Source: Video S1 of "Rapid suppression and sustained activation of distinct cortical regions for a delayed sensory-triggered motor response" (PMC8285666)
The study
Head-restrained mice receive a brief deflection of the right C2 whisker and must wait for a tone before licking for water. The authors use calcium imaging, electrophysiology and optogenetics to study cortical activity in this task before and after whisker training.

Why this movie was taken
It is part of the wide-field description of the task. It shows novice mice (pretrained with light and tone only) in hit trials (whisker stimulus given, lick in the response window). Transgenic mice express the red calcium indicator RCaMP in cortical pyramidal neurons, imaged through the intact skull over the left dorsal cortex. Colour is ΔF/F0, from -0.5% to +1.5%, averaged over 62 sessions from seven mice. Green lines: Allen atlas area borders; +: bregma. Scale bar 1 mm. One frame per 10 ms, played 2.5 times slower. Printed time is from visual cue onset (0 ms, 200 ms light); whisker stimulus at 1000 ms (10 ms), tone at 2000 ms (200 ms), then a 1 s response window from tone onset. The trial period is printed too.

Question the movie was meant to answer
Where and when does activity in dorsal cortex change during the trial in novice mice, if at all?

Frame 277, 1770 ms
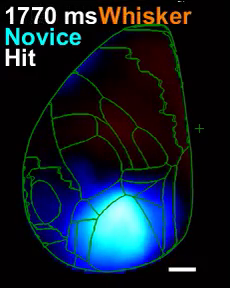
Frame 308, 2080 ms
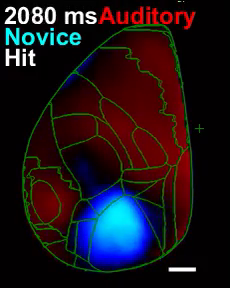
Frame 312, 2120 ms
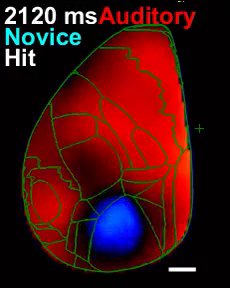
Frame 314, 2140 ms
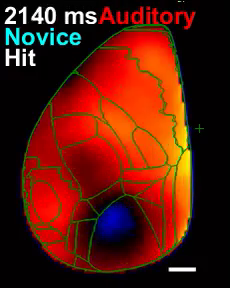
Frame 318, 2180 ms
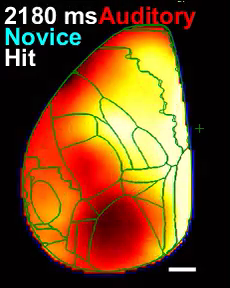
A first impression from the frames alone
One spot beside the C2 focus stays low through the delay and the whole lick surge. Seen in frames: a small dip appears lateral to the whisker focus by 1450 ms and persists to 2080 ms. Close to the same place, the cortex lags at 2180-2200 ms and keeps the only interior trough at 2300 ms, when nearly everything else is at the ceiling. My full-movie summary adds that it almost fills by 2450 ms and deepens again by 3000 ms. Its position next to the activated column, not on it, fits lasting lateral inhibition or depression of neighbouring columns. Less drive during licking, a fixed vessel, or delayed blood volume are alternatives. The stable location across very different states is not explained by the background.

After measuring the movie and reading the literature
Weak spot in whisker cortex during licking
In both movies of licking trials, from the same seven mice, a small patch at the outer edge of the whisker cortex ends up as the least bright point of the imaged interior, but nothing shows that the whisker touch causes it.

The decisive test cannot be run: no opened figure images licking without a whisker stimulus, and there are no per-mouse maps. What follows is a description with an inferred cause.

The first reader joined two events at one place, a dip beside the whisker focus in the delay and a trough during licking. They come apart.

The lick trough is seen in 2 of 2 lick movies. In novice hits it lies about 0.75 mm from the C2 focus, lateral and slightly anterior; every surrounding sector is brighter from 2150 ms onward, and from 2250 ms at most 0.1% of other interior pixels are lower. Expert hits show it within a few pixels of the same place. This is not independent evidence, because the same seven mice were imaged at both stages. It is not the lowest place throughout: visual cortex is lower at 2150-2200 ms in novices, and auditory cortex and the lateral rim are lower early in experts.

The delay dip is slight. Of the windows tested it is closed only near 1450 ms, and in none of the other three movies. The spot responds positively to the whisker in 4 of 4 movies. In both hit movies it stays above its pre-whisker level; in both miss movies it drops below it late in the delay, which counts for inhibition, yet C2 itself drops further and in novice misses half of the sectors do too.

Does the trough need the whisker stimulus? In novice correct rejections, with no whisker stimulus and no lick, the lateral barrel field is a dark island after the tone; in expert correct rejections the low zone instead runs on from the orofacial suppression. That is 1 of 2 maps, judged by eye. Novice misses show a faint trough at the spot; expert misses have theirs further anterior. In misses a more anterior point rises even less to the tone, so the spot is special chiefly during licking.

A vessel or blood-volume cause is less likely, since tdTomato mice show no such spot and subtraction leaves the trough, but they are different animals.

I favour weak, brief recruitment of lateral barrel field by licking and movement (about 60%). This resembles, at a coarser scale, the laboratory's earlier result that whisker cortex encodes the cue and tongue-jaw cortex the lick (PMC6859494). Which whiskers lie there, and whether they are weakly driven or held down, is untested. The paper prints the trough in Figures 2C, S2 and S3A, with no comment in the passages I read. Figure S6 covers only the first 200 ms after the whisker. The lateral inhibition reading is not supported.

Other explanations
(1) Lasting lateral inhibition or depression from the C2 deflection: about 10%. For: site beside C2, closed dip near 1450 ms, and the fall below pre-whisker level in 2 of 4 movies (both misses). Against: positive early response 4 of 4; in novice miss, where it falls by 50, four of the eight sectors fall by more (65 to 217), so it is not focal there; it rises relative to pre-whisker in both hit movies (by 23 and 284 at 1600-1900 ms); a post-tone low without a whisker stimulus in novice CR (1 of 2 maps). The falling signal before the stimulus prevents strict exclusion. Needed and missing: false-alarm maps, another deflected whisker.

(2) Fixed vessel or blood volume: about 15%. For: stable place, uncorrected signal, and novice and expert imaging used the SAME mice (Fig 1C), so the expert repeat does not exclude a fixed optical feature. Against: no comparable focal spot in tdTomato expert hits, and the trough survives subtraction (Fig S3A); but those are other animals. Not focal in the baseline (3-5 of 8 sectors brighter in the hit movies), though a multiplicative effect would be invisible there. Missing: vessel overlay per mouse.

(3) Alignment of all mice on the C2 barrel (Methods) or mean-image and display effects: about 10%. Alignment makes a small feature near C2 easier to see; clipping makes it look isolated after 2300 ms, but in novice hits it is measured at 2150-2250 ms when the spot and most of its surround are below the ceiling.

(4) Active hold-down during licking or other: about 5%, untested.

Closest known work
PMC8285666 (source; opened in passages and figures): nearest. It prints the same trough in Fig 2C, S2 and S3A but I found no sentence on it; what is left is naming and measuring it. PMC6859494 (opened, passages): same laboratory; wS1 neurons encode the whisker cue and not lick direction, tjM1 encodes licking. Similar idea of weak lick coding in whisker S1; differs in method and in having no focal low spot in the passages read. PMC1914403 (opened, passages): surround whisker also excites a barrel column (0.20 against 0.32 response probability), compatible with the positive response at the spot; not about licking. PMC3389675 (not opened): review of surround suppression. Six searches gave no paper whose title or opening describes a lick-time trough lateral to C2.

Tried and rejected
Point medial to C2 as mirror control: lies on the visual negative field, so eight sectors were used instead. Claim that the spot never falls below its pre-whisker level: rejected, it does in 2 of 4 movies. Claim that it is the least responsive place to tone and licking throughout: rejected by rank and by the tone rise in misses. Crossing times: spot reaches index 500 at 2280 ms, neighbours at 2210-2240, a lag that low amplitude alone could give. Expert movie as independent replicate or vessel control: rejected, same mice. Per-mouse vessel overlay and false-alarm maps: not available.

